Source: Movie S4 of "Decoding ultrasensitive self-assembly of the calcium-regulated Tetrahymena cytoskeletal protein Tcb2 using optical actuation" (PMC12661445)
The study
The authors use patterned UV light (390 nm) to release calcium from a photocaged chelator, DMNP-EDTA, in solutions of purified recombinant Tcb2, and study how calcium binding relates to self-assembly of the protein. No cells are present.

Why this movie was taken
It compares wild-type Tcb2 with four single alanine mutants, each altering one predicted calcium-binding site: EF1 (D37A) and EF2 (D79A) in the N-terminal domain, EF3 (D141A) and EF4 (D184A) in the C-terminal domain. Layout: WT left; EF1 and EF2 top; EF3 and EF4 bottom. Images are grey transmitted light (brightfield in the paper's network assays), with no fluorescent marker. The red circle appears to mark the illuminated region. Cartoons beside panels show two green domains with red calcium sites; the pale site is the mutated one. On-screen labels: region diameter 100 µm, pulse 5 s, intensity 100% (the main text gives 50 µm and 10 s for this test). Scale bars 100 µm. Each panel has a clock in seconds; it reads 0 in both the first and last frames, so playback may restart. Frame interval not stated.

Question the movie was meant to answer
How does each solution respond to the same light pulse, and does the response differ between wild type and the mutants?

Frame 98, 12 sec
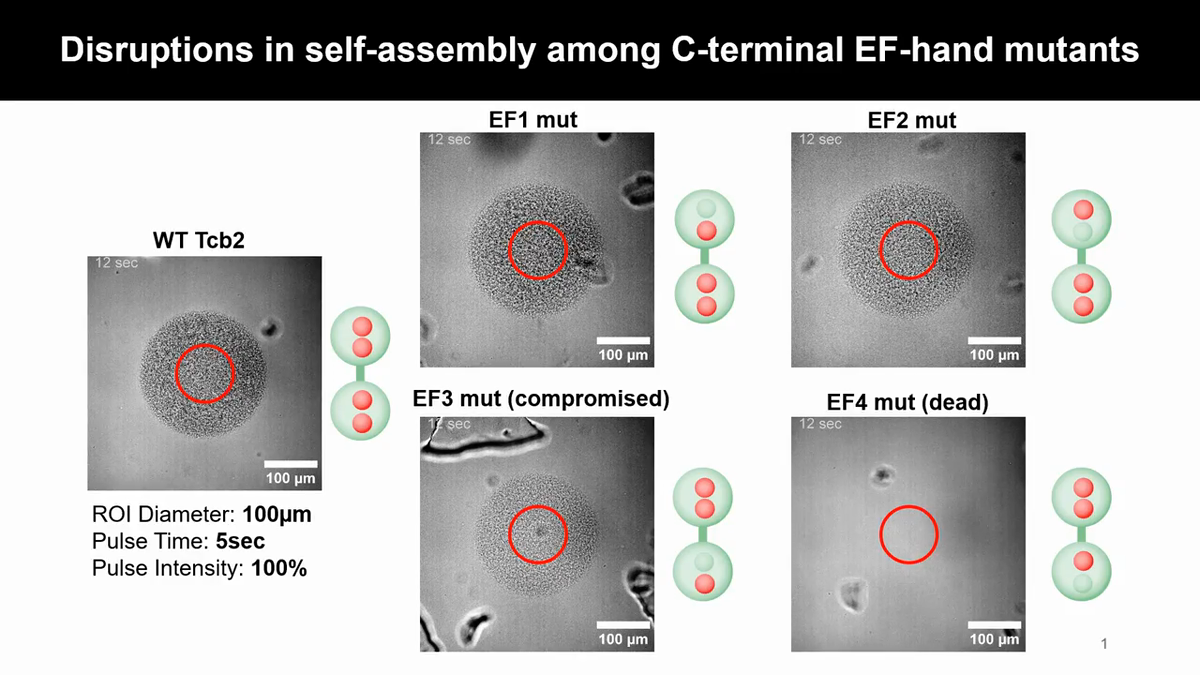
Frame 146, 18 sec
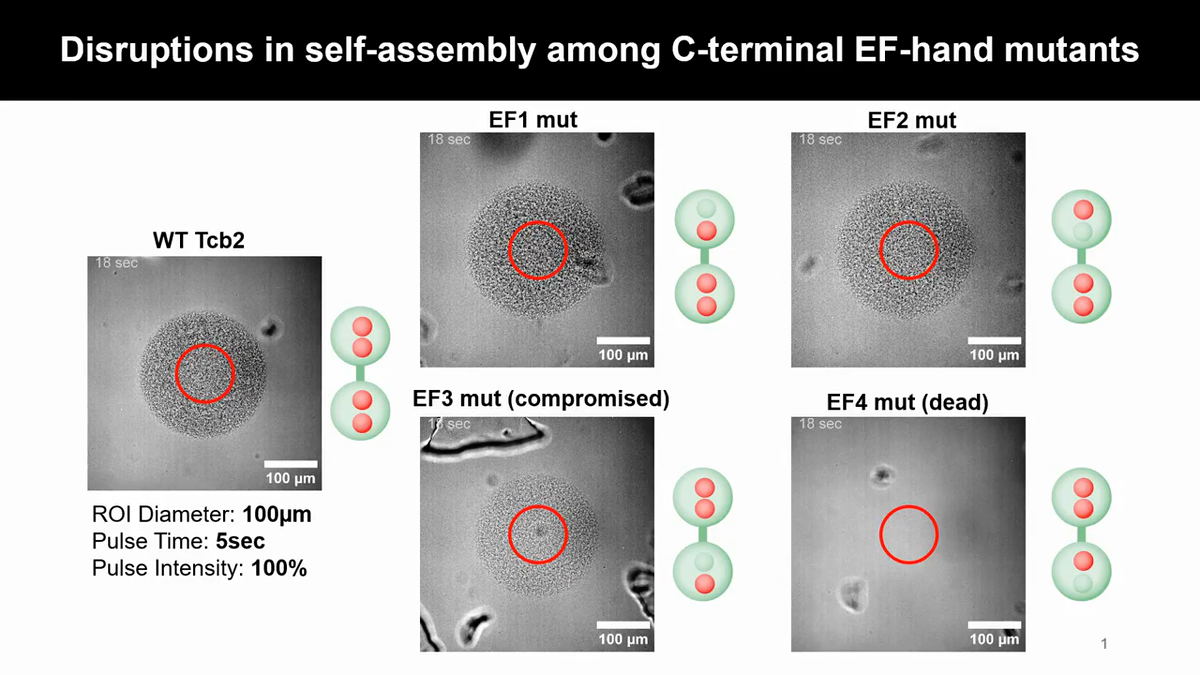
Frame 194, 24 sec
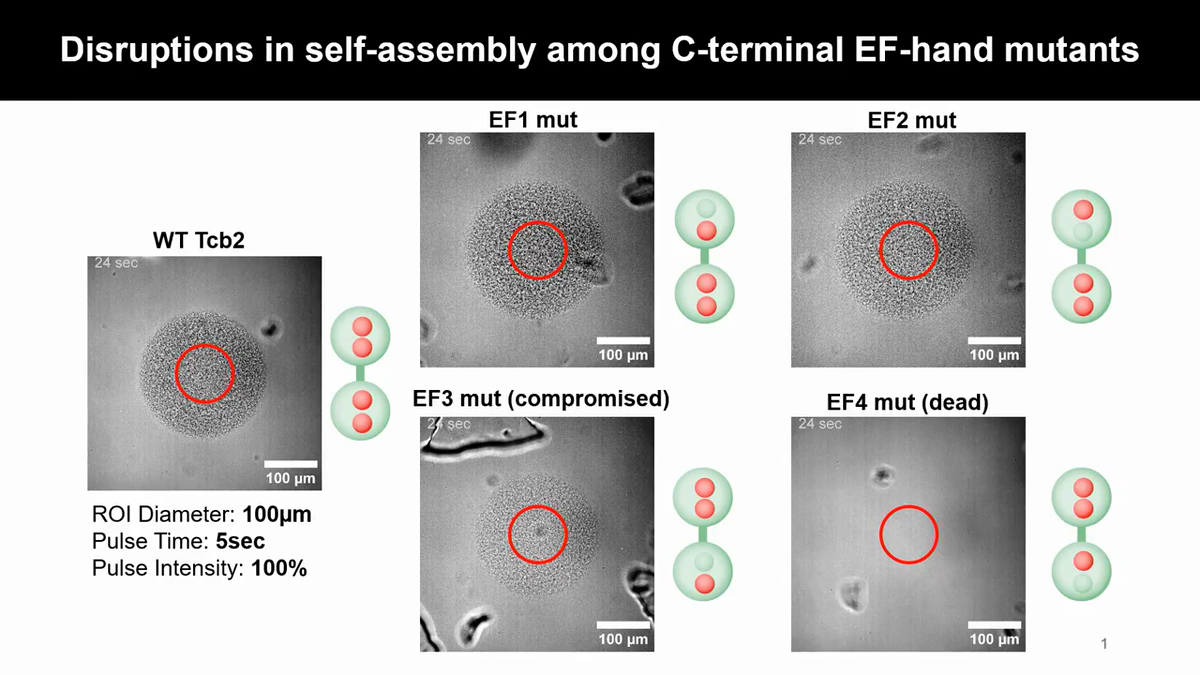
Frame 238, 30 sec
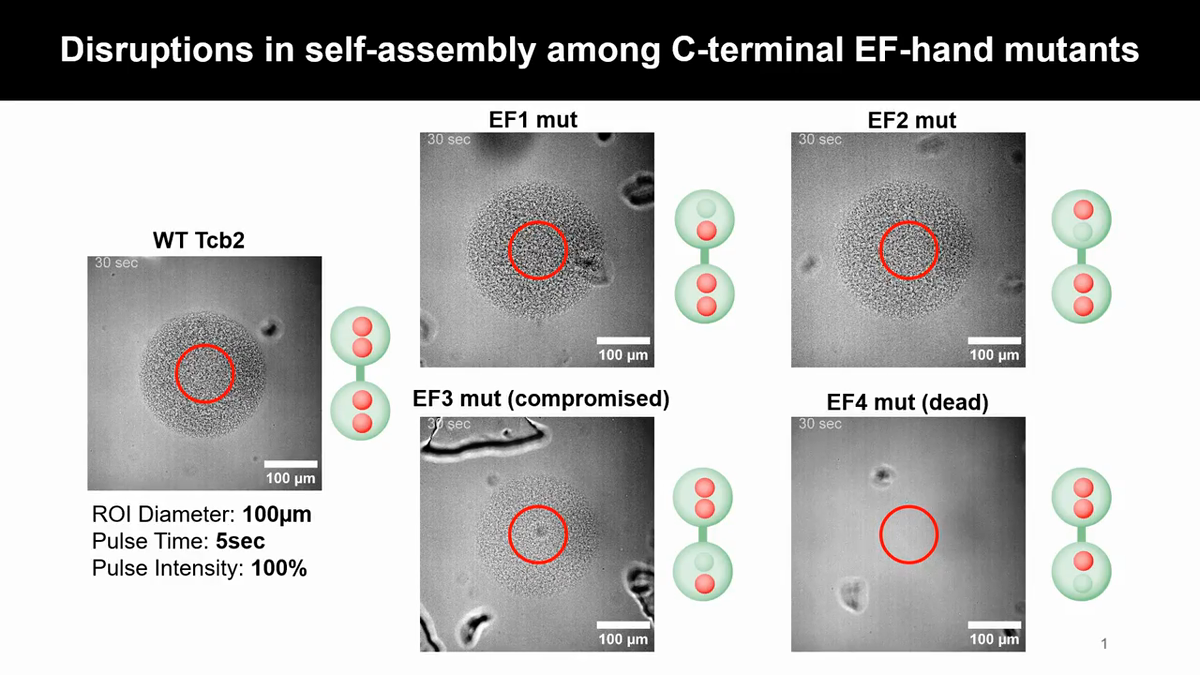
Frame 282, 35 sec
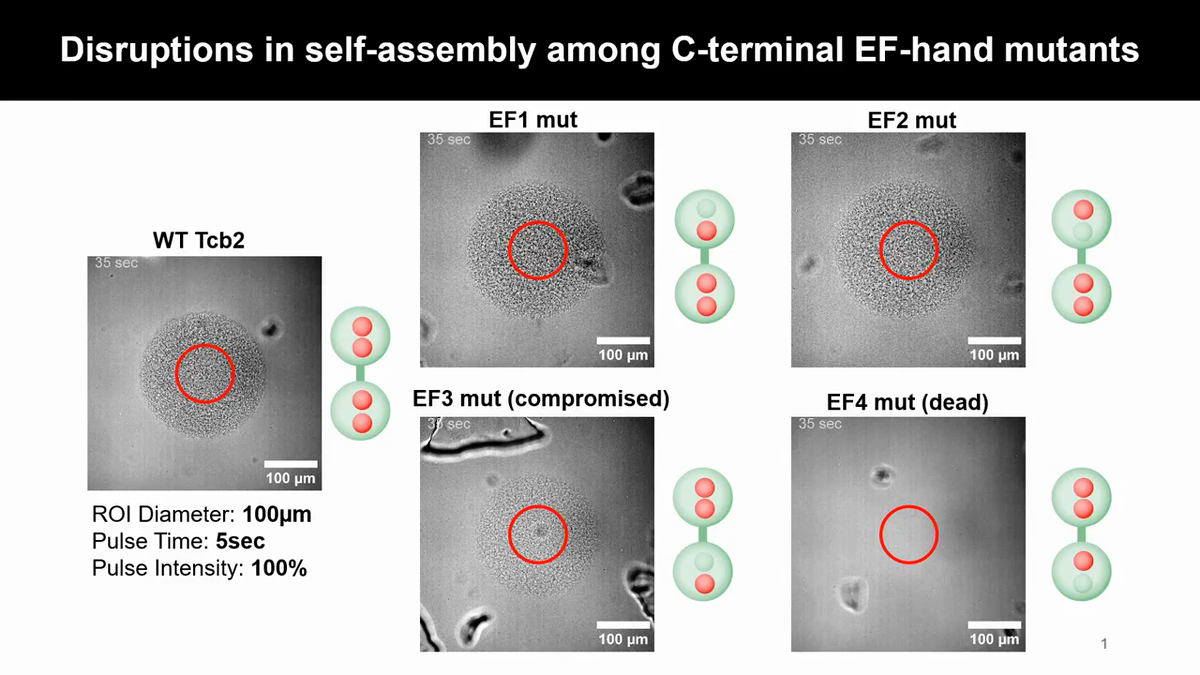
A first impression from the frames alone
Networks thin without retreating: the edge stays where growth stopped. Seen: outlines nearly stop moving between about 12 and 18 s and stay fixed to 35 s while all four networks pale. The notes measured the WT outer band paling more than its centre, yet its outline remains recognisable. Established: if assembly reversibly tracked a calcium threshold, the edge should move back inward as calcium is diluted or recaptured. Inference: a pinned, thinning edge suggests hysteresis, meaning less calcium is needed to keep the network than to form it, or disassembly is much slower than calcium loss. Tcb2 networks could then hold a short memory of where calcium once rose.

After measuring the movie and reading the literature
Protein gel outlasts the calcium signal, briefly
After the calcium-releasing light goes off, Tcb2 gels fade and their edges draw back by only a few micrometres, and in the one recording with a calcium dye the gel edge is still there 3-4 s later although the dye signal has fallen about five-fold; a sister paper already explains this as slow dissolution.

Tcb2 is a calcium-binding protein that gels when light releases calcium. The first reader saw four gels fade after the light went off without their outlines moving in, and proposed hysteresis or slow disassembly.

The tests that would decide this could not be run: Movie S4 has no calcium dye, there are no slow calcium ramps, and no recording reaches full dissolution.

The fading is real in 4 of 4 gels, but the outline is not strictly fixed. Growth continued after light-off: the wild-type edge moved from about 104 to 121 µm between frames 44 and 98. From frame 98 to 278 the half-darkness edge withdrew 3 to 8 µm in 4 of 4 gels, while the texture edge changed by -4.5±0.9 µm in wild type, +2.4 in EF1, +2.6 in EF2 and -1.6 in EF3. Across Movies S1, S2 and S4, texture stayed within 3 µm in 5 of 7 gels and the darkness edge retreated in 6 of 7. Cores paled by 13-15%, and 35% in EF3; EF4, which makes no gel, also lost 2.5 grey levels, and texture contrast hardly fell, so some paling may be optical. There was no drift or inward flow. The wild-type rim changes its fine texture, so it is not frozen.

Movie S3, one event, allows a short test. Interpolated at the gel's edge, dye signal was about 26 to 34 display units while the gel grew, and about 6 some 3-4 s after light-off, when the texture edge had withdrawn about 1 px of 21. The edge therefore outlasted the signal at which it formed. Against this, the core's darkness had already dropped by 37% and the darkness edge by 1.9 px. The dye binds calcium weakly and would miss calcium held by the protein, so bound calcium and cause are untested, and nothing here extends the comparison to the mutants.

The source paper already says the boundary partly recedes and the remainder persists, and plots radius and calcium-bound Tcb2 separately. A sister paper gives the explanation: calcium leaves fast, Tcb2-Tcb2 bonds break slowly, and gel surviving 29 s dark intervals lets repeated flashes ratchet it up. The proposed short memory is therefore known.

What is left as new is small: the dye-at-edge comparison in one movie, and a hint, from one panel, that EF3 gels lose proportionally more darkness, although their absolute core loss matches EF1's. I judge slow dissolution about 65% likely, with retained calcium the main alternative or contributor.

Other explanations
Rivals 1, 3 and 4 can coexist with the main explanation, so figures do not sum to 100%.
1. Calcium stays bound in the gel, unseen by the low-affinity dye: about 35% as a contributor. For: dye Kd; limit of the subtraction method. Against: the sister paper states fast unbinding, but partly from a model. Not tested.
2. Thermodynamic hysteresis (lower calcium needed to keep than to form): about 10%. Not separable from slow kinetics without ramps. Against: near-threshold networks vanish within seconds (Fig. 2B-D) and single-flash networks mostly dissolve in 29 s of dark.
3. Free calcium at the S4 edge still above the assembly level: about 15%. For: no dye in S4; larger, stronger pulse. Against: S3 and decays in Figs 3B and 4B, for other pulses.
4. Paling is partly optical (photoproduct loss, coarsening, focus): about 40% as a contributor. For: EF4 loses 2.5 levels; texture contrast is nearly kept. Against: WT loses 7.2 in the core and 11.4 in outer amplitude.
5. Whole-field drift or inward flow: not supported. Display scaling between panels is unknown and could not be checked.

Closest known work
Nearest: PMC13035854 (Nat Commun 2026, same protein and chelator; passages opened; its SI was not available to me). Same: after light-off calcium rapidly unbinds and is recaptured, the network slowly dissolves because Tcb2-Tcb2 unbinding is slow, and bound Tcb2 is 'ratcheted' across 29 s dark phases, i.e. the proposed short memory. Differs: mechanics and modelling, no EF-hand mutants in the passages read. Left as new: only the dye-at-edge comparison in S3 (1 event) and the mutant fading values (1 panel each).
PMC12661445 (source, read): persistence, partial recession and the assembly threshold, without the comparison.
PMC10775985 (PLoS Pathog 2023, passages opened): calcium-induced centrin droplets; EDTA dissolves most at once, PfCen3 becomes increasingly irreversible. Related family, different protein.
PMC5816514 (abstract opening only): assembly/disassembly hysteresis in elastin-like polypeptides.

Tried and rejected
First measurement script gave no output, rerun on cropped panels. An early mask left out the network centre; core values come from a check. The S3 dye profile first used a wrong centre in the Tcb2 dye panel, redone; only the brightfield edges are kept from a check. My first draft said front dye was constant at 28-29 units, using one bin per frame and leaving out frame 36; interpolating at the edge gives 26-34, so the constant-threshold claim is withdrawn. Flow: outward apparent motion only in WT's rim during growth (0.60 px, frames 52-64), none later. EF4 edge fits are meaningless, as expected with no network.

